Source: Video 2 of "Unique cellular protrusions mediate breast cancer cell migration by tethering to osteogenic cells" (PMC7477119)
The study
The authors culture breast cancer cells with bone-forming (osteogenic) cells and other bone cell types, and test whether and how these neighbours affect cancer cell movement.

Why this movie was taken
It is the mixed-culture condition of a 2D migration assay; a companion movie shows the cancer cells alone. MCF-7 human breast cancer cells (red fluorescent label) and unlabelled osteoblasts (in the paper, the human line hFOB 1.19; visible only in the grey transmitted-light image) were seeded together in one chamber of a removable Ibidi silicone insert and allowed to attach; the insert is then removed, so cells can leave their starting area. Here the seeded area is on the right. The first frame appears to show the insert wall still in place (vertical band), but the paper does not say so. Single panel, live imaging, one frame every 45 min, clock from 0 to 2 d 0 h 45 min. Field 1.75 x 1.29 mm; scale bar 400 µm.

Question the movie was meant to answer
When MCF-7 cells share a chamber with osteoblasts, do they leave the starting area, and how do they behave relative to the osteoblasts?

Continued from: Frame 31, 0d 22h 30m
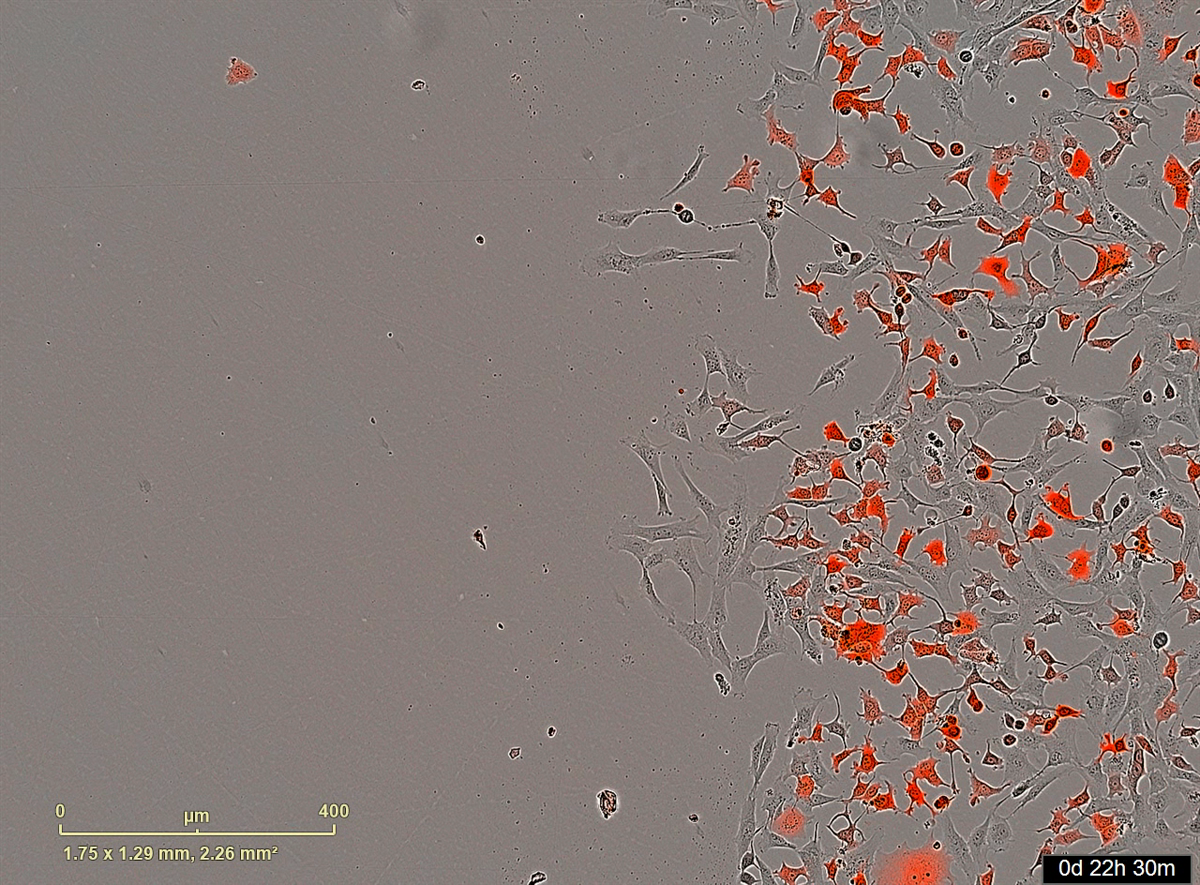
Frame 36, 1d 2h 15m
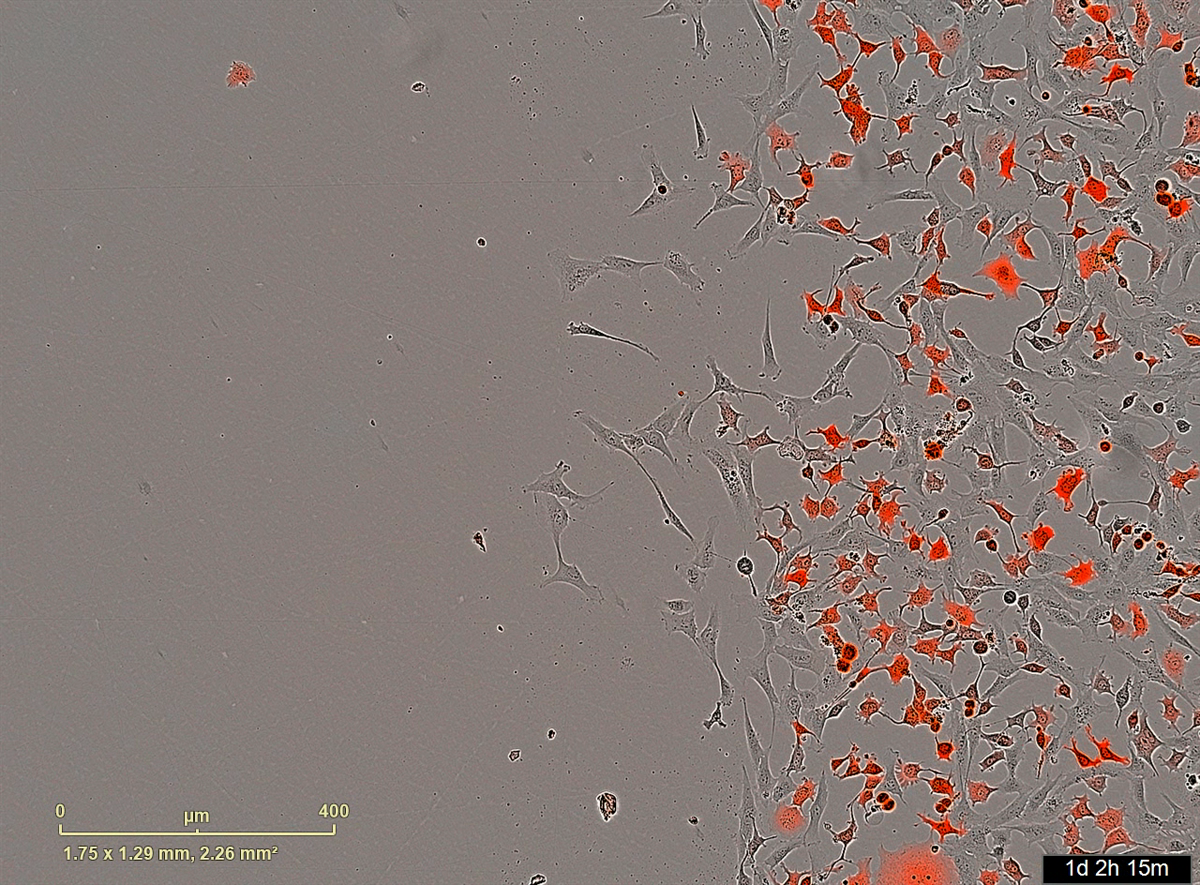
Osteoblasts continue to disperse while the cancer cells stay behind, so the two populations are separating at the front. Three loosely linked osteoblasts from the lower group gain about 120 µm, accelerating as a gap opens behind them; the upper leader gains about 35 µm. Another unlabelled cell, compact around 23 h, stretches into a lone spindle ahead of its neighbours. Weak, transient adhesion and self-polarised crawling would explain this scattering. Division adds to it: in the lower group an unlabelled cell rounds with a bright central bar at 1 d 0 h, small spread cells lie there 45 min later, and a second rounded cell shows a bar at 1 d 2 h 15 min.

Most MCF-7 cells still do not follow. The spiky cell by the upper group barely moves, and the dim cells that had shifted outward in the middle stop. The labelled body on the upper osteoblast stays attached but gains only about 25 µm, moving at its carrier's pace.

Deeper in, a labelled cell rounds and becomes two round bodies, probably dividing. The MCF-7 cell that stayed round shifts roughly 75 µm, probably dragged by neighbours, and turns lobed beside the granular remains, now favouring death over delayed mitosis.

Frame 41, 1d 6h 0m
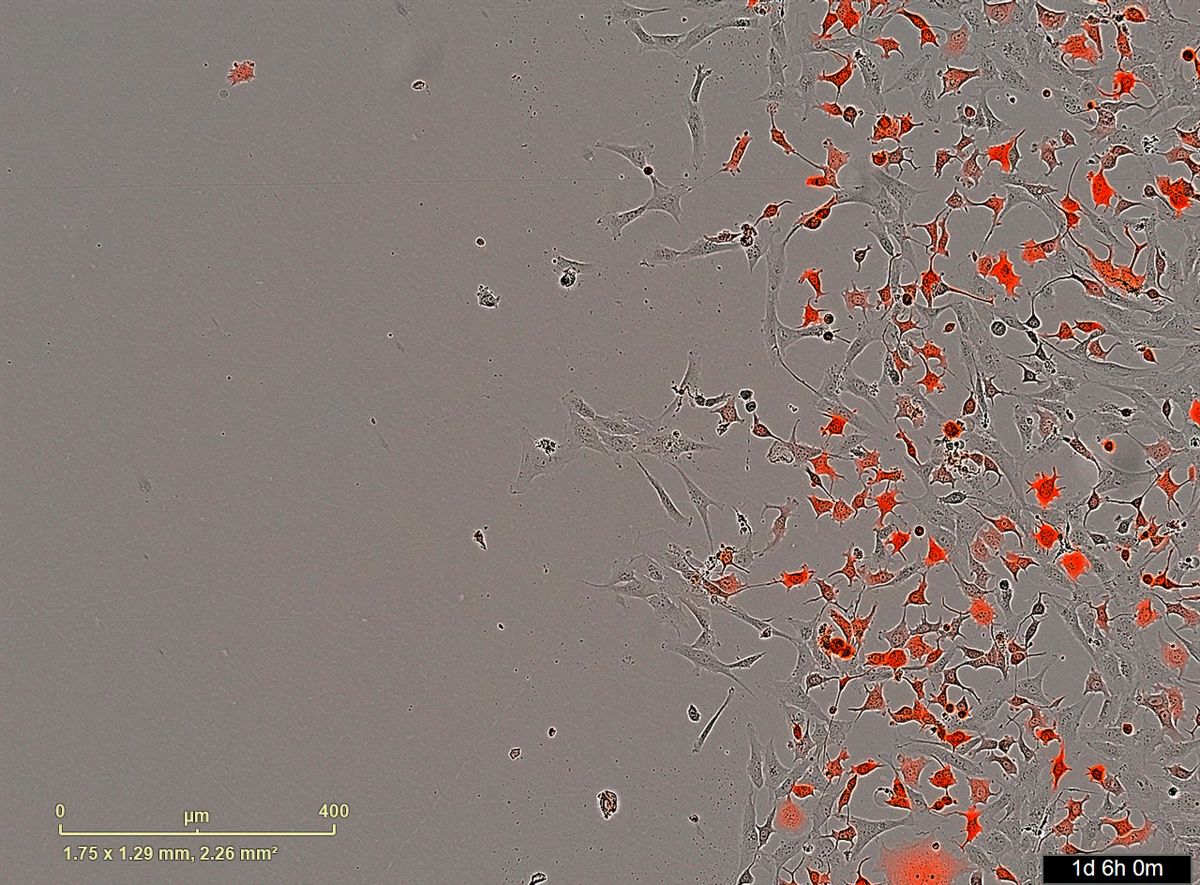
The osteoblast exit now stalls, because the farthest cells collapse or contract. The lone spindle touches the leader of the upper chain, separates, crawls roughly 120 µm farther and by 6 h has pulled in to a small, granular body; rounding alone could be retraction, detachment or death. The chain leader, already packed with dark granules, collapses between 3 h 45 min and 4 h 30 min into a clump with fine trailing fibres, which suggests apoptosis. A neighbour that stays spread keeps the clump attached to it. Behind them, osteoblasts regroup rather than advance: the lower trio loosens, with some cells lying farther back.

The spiky MCF-7 cell is not free of the osteoblasts. As the one beside it moves off, the cancer cell is drawn into a narrow shape and stays joined to it by a thin process, about 65 µm long at 5 h 15 min and still visible at 6 h. The pull reshapes the cell but does not move it outward yet. Lower down, a dimmer labelled cell shifts about 60 µm outward among osteoblasts, and a bright MCF-7 cell trails it at the end of a similar thin thread.

Deeper in, the lobed MCF-7 cell neither divides nor respreads, further supporting death.

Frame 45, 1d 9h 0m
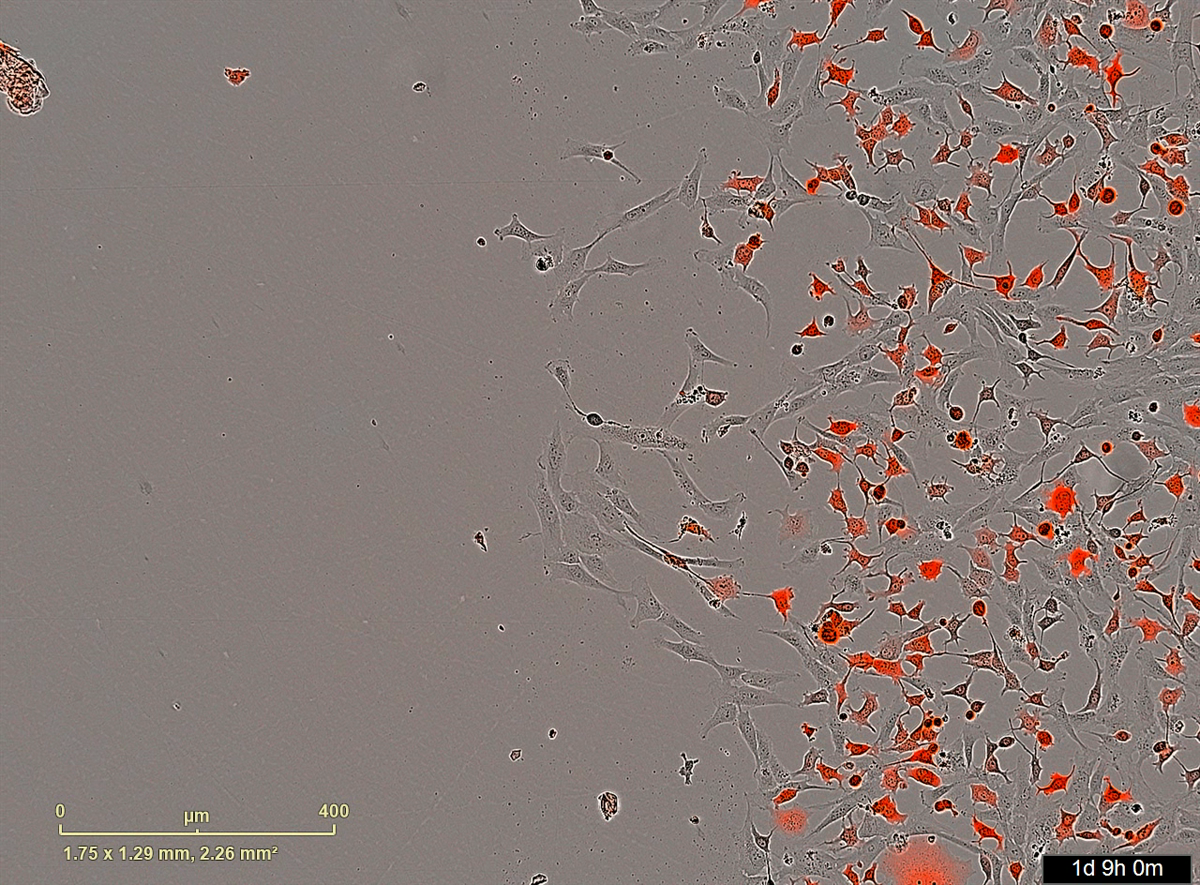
Osteoblast exit resumes. The lone spindle that had shrunk to a granular body spreads again, so it was alive, and by 9 h it touches the upper group. Fresh spindles there reach roughly 60-100 µm farther. The spread cell beside the former leader's remains is its old neighbour, now carrying the clump, so the leader itself still looks dead. Lower down, separate groups converge into a curved front through sideways movement and modest outward gain.

The clearest joint movement so far involves tethering. A labelled cell lying on osteoblasts is drawn out with them: its body moves about 60 µm outward while a thin process grows ahead of it along an osteoblast to about 90 µm. A second MCF-7 cell behind stays joined to it by a thin bridge, and a bright third cell reaches toward that one with its own thread. This fits an osteoblast that keeps hold of the cancer cell as it crawls, pulling out the process and then the body; active extension by the cancer cell is also possible. The upper spiky MCF-7 cell sends another thin process outward, about 65 µm, but shifts mostly along the front.

Deeper in, a clumped MCF-7 group loosens into stretched cells linked by thin processes. The labelled clump appearing at the far side of the open area probably drifted in.

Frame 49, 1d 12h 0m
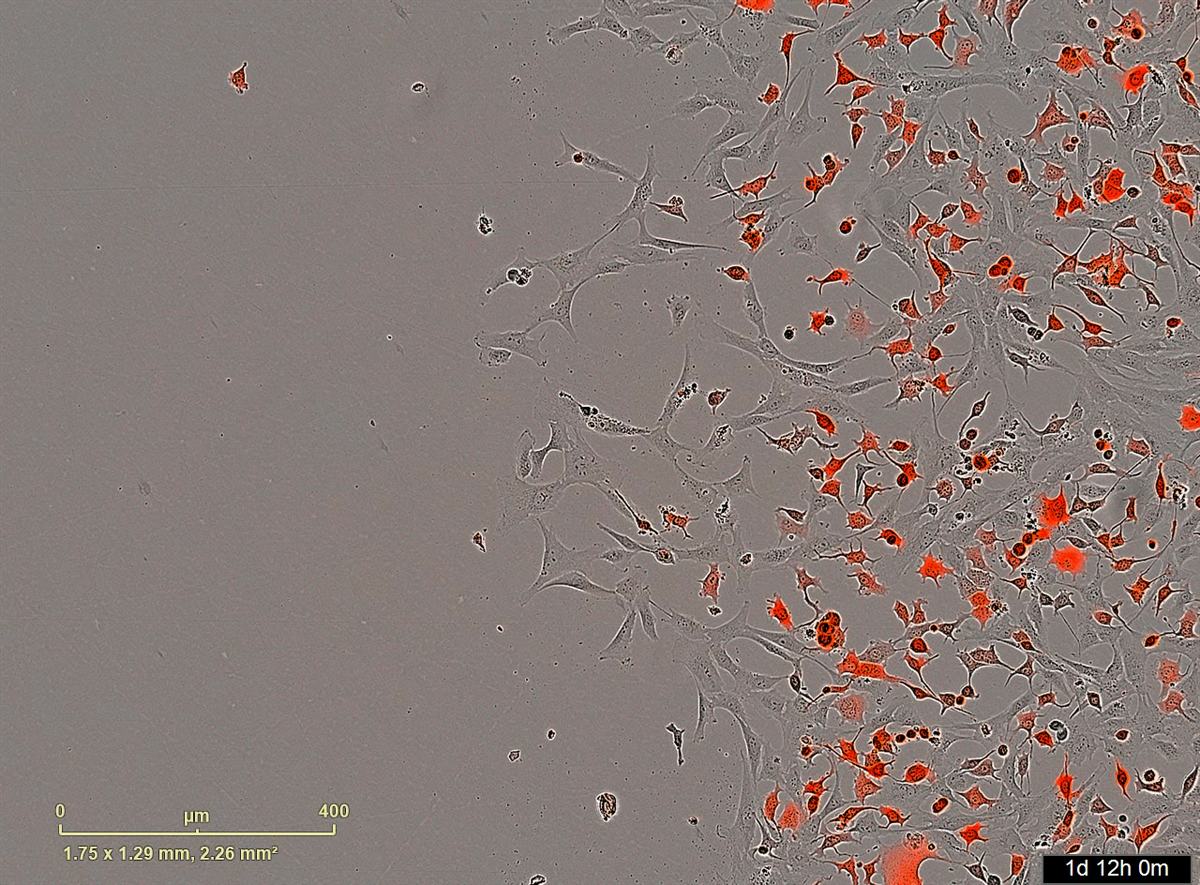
Osteoblasts keep leaving, now as an open, branching network instead of a compact front. In the upper group a few linked cells crawl steadily outward by roughly 100 µm. The lower group's smooth curve breaks into star-shaped cells joined by long, thin processes, with concave edges between them, and gains about 50 µm. Such edges suggest contractile cells pulling on a few anchor points while protrusions extend into free substrate.

The tethered MCF-7 cell stays linked to its osteoblast. Its thin process reaches about 110 µm by 10 h 30 min, then shortens to about 65 µm at 12 h while the body moves some 45 µm outward, as if reeled toward the contact. The bridge to the cell behind breaks, and that cell stays. Near the upper group a small spiky labelled cell beside osteoblasts moves out about 50 µm; most other labelled cells gain about 20 µm or less. The solitary labelled cell far out stays put, so open substrate alone does not trigger migration. The labelled clump near it vanishes within 45 min, confirming that it was floating.

The lone osteoblast that had respread collapses again into a granular body by 10 h 30 min and does not recover by 12 h, so it has probably died. Behind the front, one rounded MCF-7 cell becomes a pair and then respreads, probably dividing.

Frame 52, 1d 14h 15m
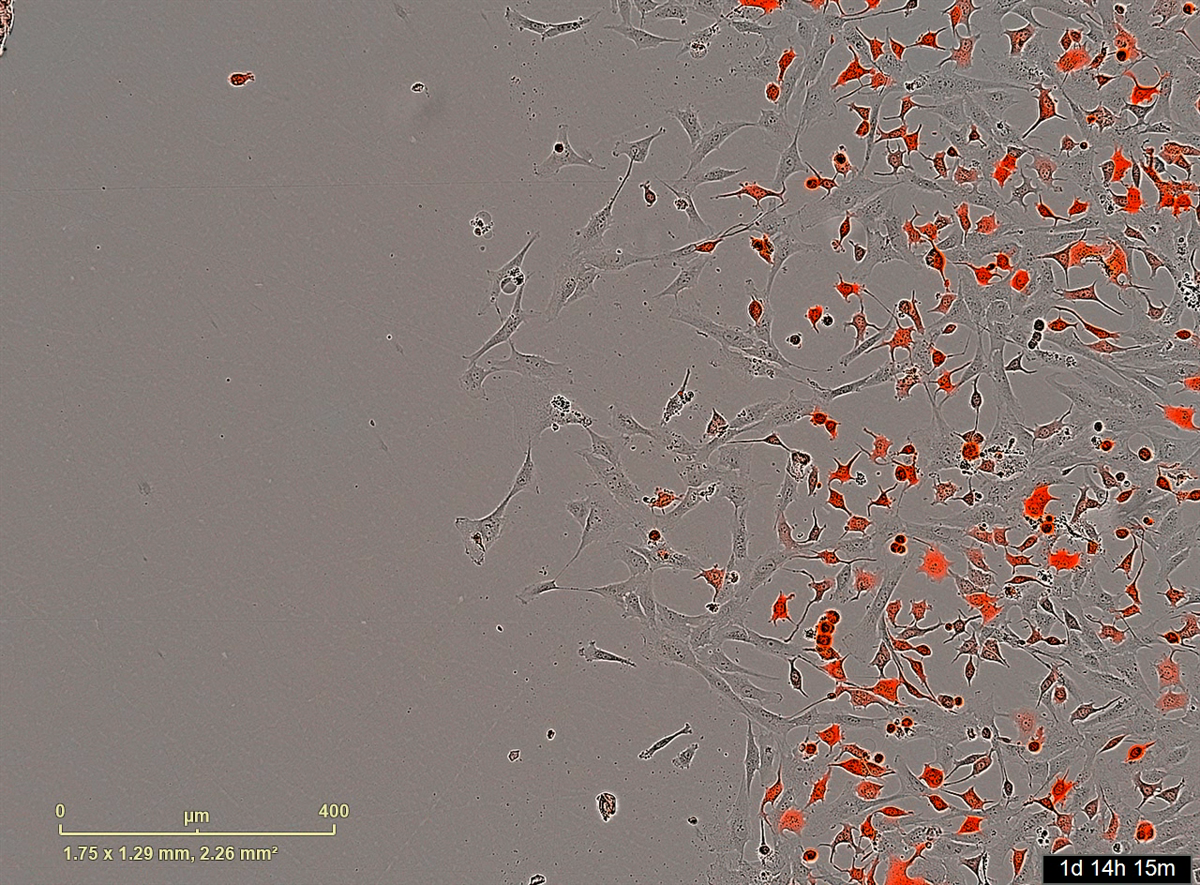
Osteoblasts now break their branching network apart, so scattering outpaces advance. The concave-edged lower group comes apart into single spindles and loose chains. One, still tethered by a long tail, reaches about 60 µm farther, while the upper group's tip gains only about 20 µm. Long processes probably give way as cells crawl apart. Exit still costs cells: a front spindle already full of dark granules contracts into a granular clump by 13 h 30 min, suggesting death.

A few MCF-7 cells move with the osteoblasts and then lose hold. One leaves a labelled clump at the margin, stretches along an osteoblast process and shifts about 65 µm outward in 2 h 15 min, trailing a thin strand of roughly 100 µm. A small spiky one near the upper group touches an osteoblast with a pointed process, gains about 40 µm, then lies round and detached. The cell that had been drawn out on a long process rounds up once that process is gone. Towing is therefore brief and depends on contact.

Other MCF-7 cells divide behind the front: one spread cell rounds up, splits by 13 h 30 min and begins to respread; another rounds and forms a pair. Proliferation continues without driving exit. The distant solitary cell merely contracts.

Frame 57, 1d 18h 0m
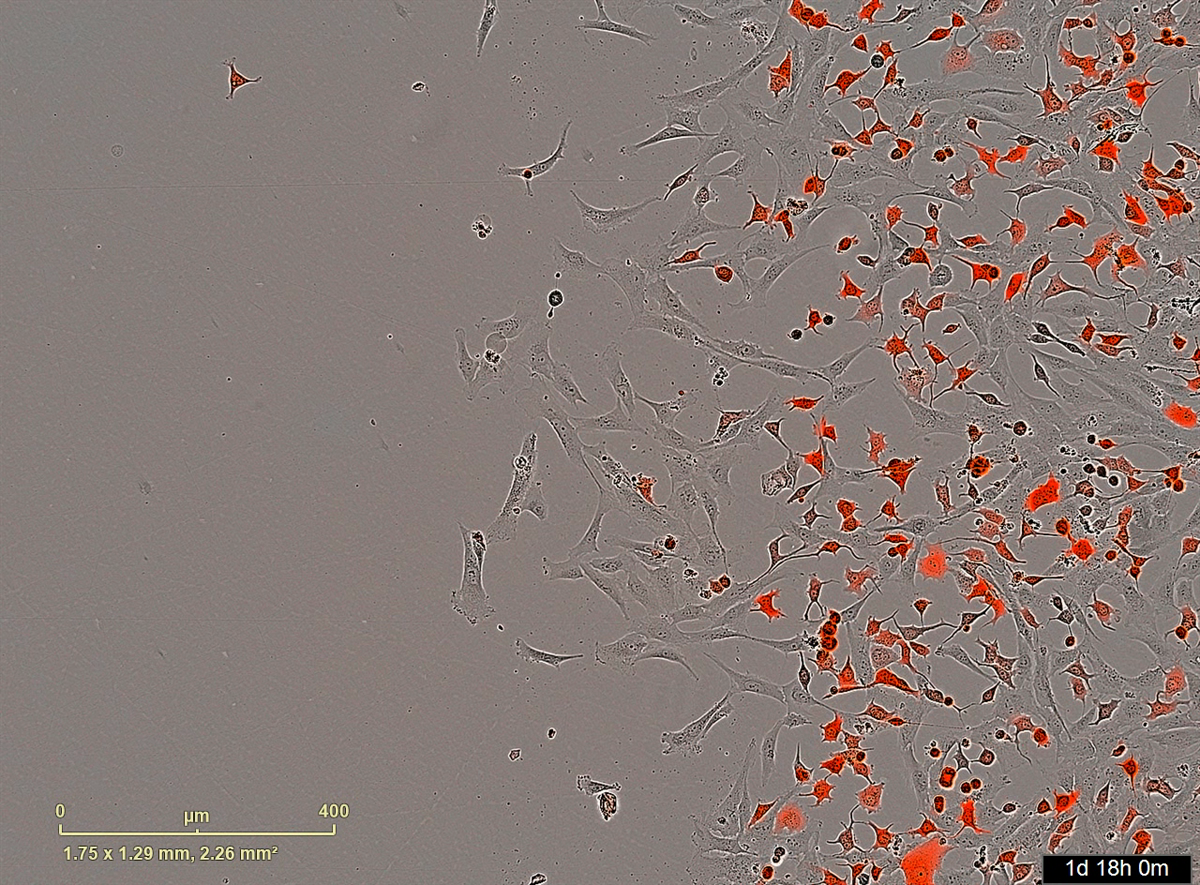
Osteoblasts now mainly rearrange along the front and fill in behind it; the farthest tips gain almost no ground. The lower leader turns parallel to the edge and slides along it by about 60 µm, while cells behind close the gap between the upper and lower groups. Exit continues where cells are sparse: two lone spindles near the lower edge move out roughly 70-90 µm, and an upper one gains about 45 µm, taking the weakly labelled round body that rides on it. At 18 h an unlabelled cell between the outposts is round with a bright central bar, probably an osteoblast in mitosis, so the outer zone also gains cells by division.

A granular clump at the front moves about 85 µm along the edge with a long spindle. Granules alone are therefore poor evidence of death; a living cell may be carrying debris.

MCF-7 cells still mostly reshape or divide. The one stretched along an osteoblast loses its long trailing strand and gains only about 20 µm; another shifts about 45 µm outward and rounds; a spiky one rounds by 16 h 30 min and becomes two bodies, probably dividing. The distant solitary cell respreads into three arms without travelling, so it can protrude but does not sustain directional movement.

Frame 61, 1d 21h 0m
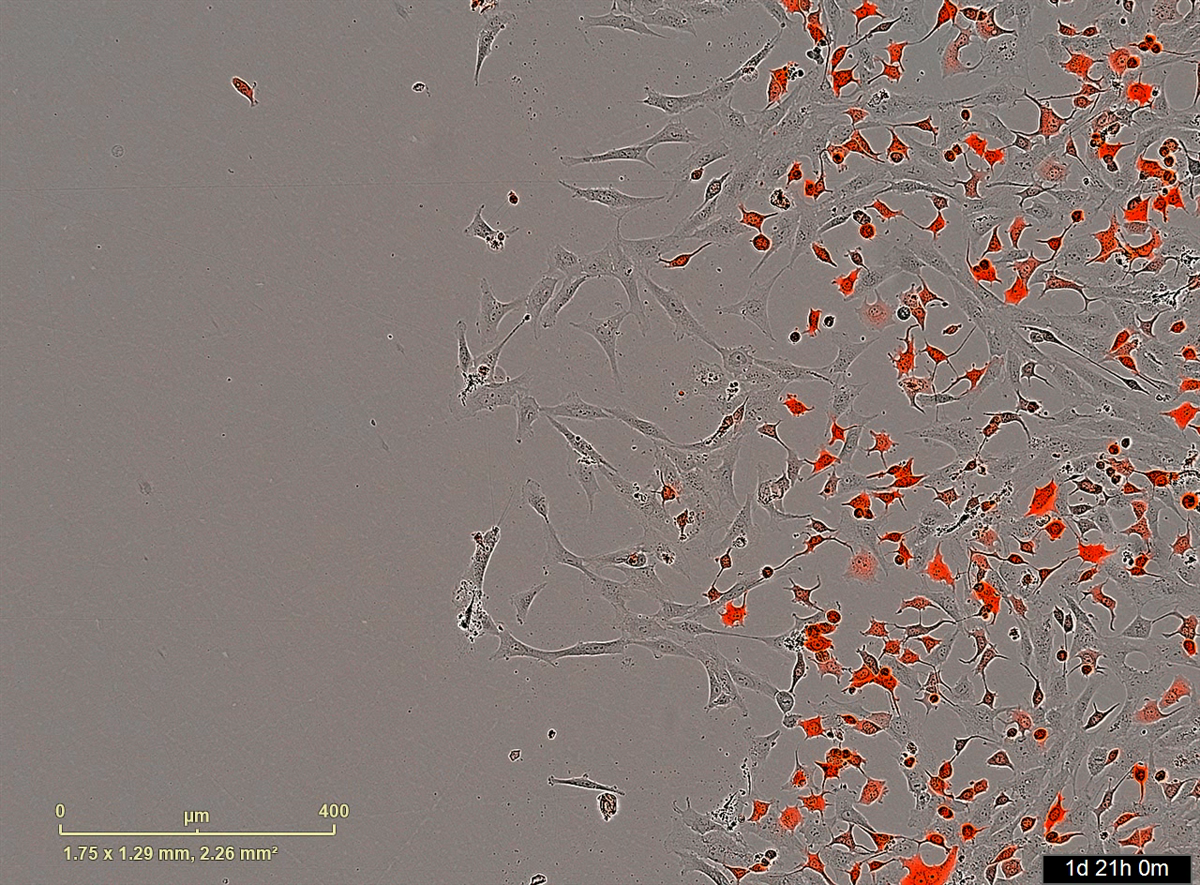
Osteoblasts advance again from the upper margin while the farthest lower outpost contracts. Upper spindles push their tips out by up to about 90 µm, but below them cells draw into a concave chain around a widening bare gap, so the network opens rather than advancing as a sheet. The flat lower leader is replaced by a granular clump by 20 h 15 min; death or strong contraction would look alike, and a spread neighbour slides along the front onto the clump. The lower lone spindle joins a chain from behind, showing again that contacts form and break readily.

Transport on osteoblasts can end. The upper lone spindle that had carried the labelled round body turns, contracts against older granular material and leaves the body behind on bare substrate at 21 h, after a ride of about 0.5 mm since 15 h 45 min on the first day. One bright MCF-7 cell at the margin shifts steadily outward by roughly 40-50 µm among osteoblast processes: crawling or towing. The solitary MCF-7 cell pulls in its arms and stays put.

The round unlabelled cell between the outposts divides by 19 h 30 min and its daughters respread. Deeper in, another unlabelled cell rounds with a bright midline bar, so proliferation helps replace osteoblasts lost at the front.

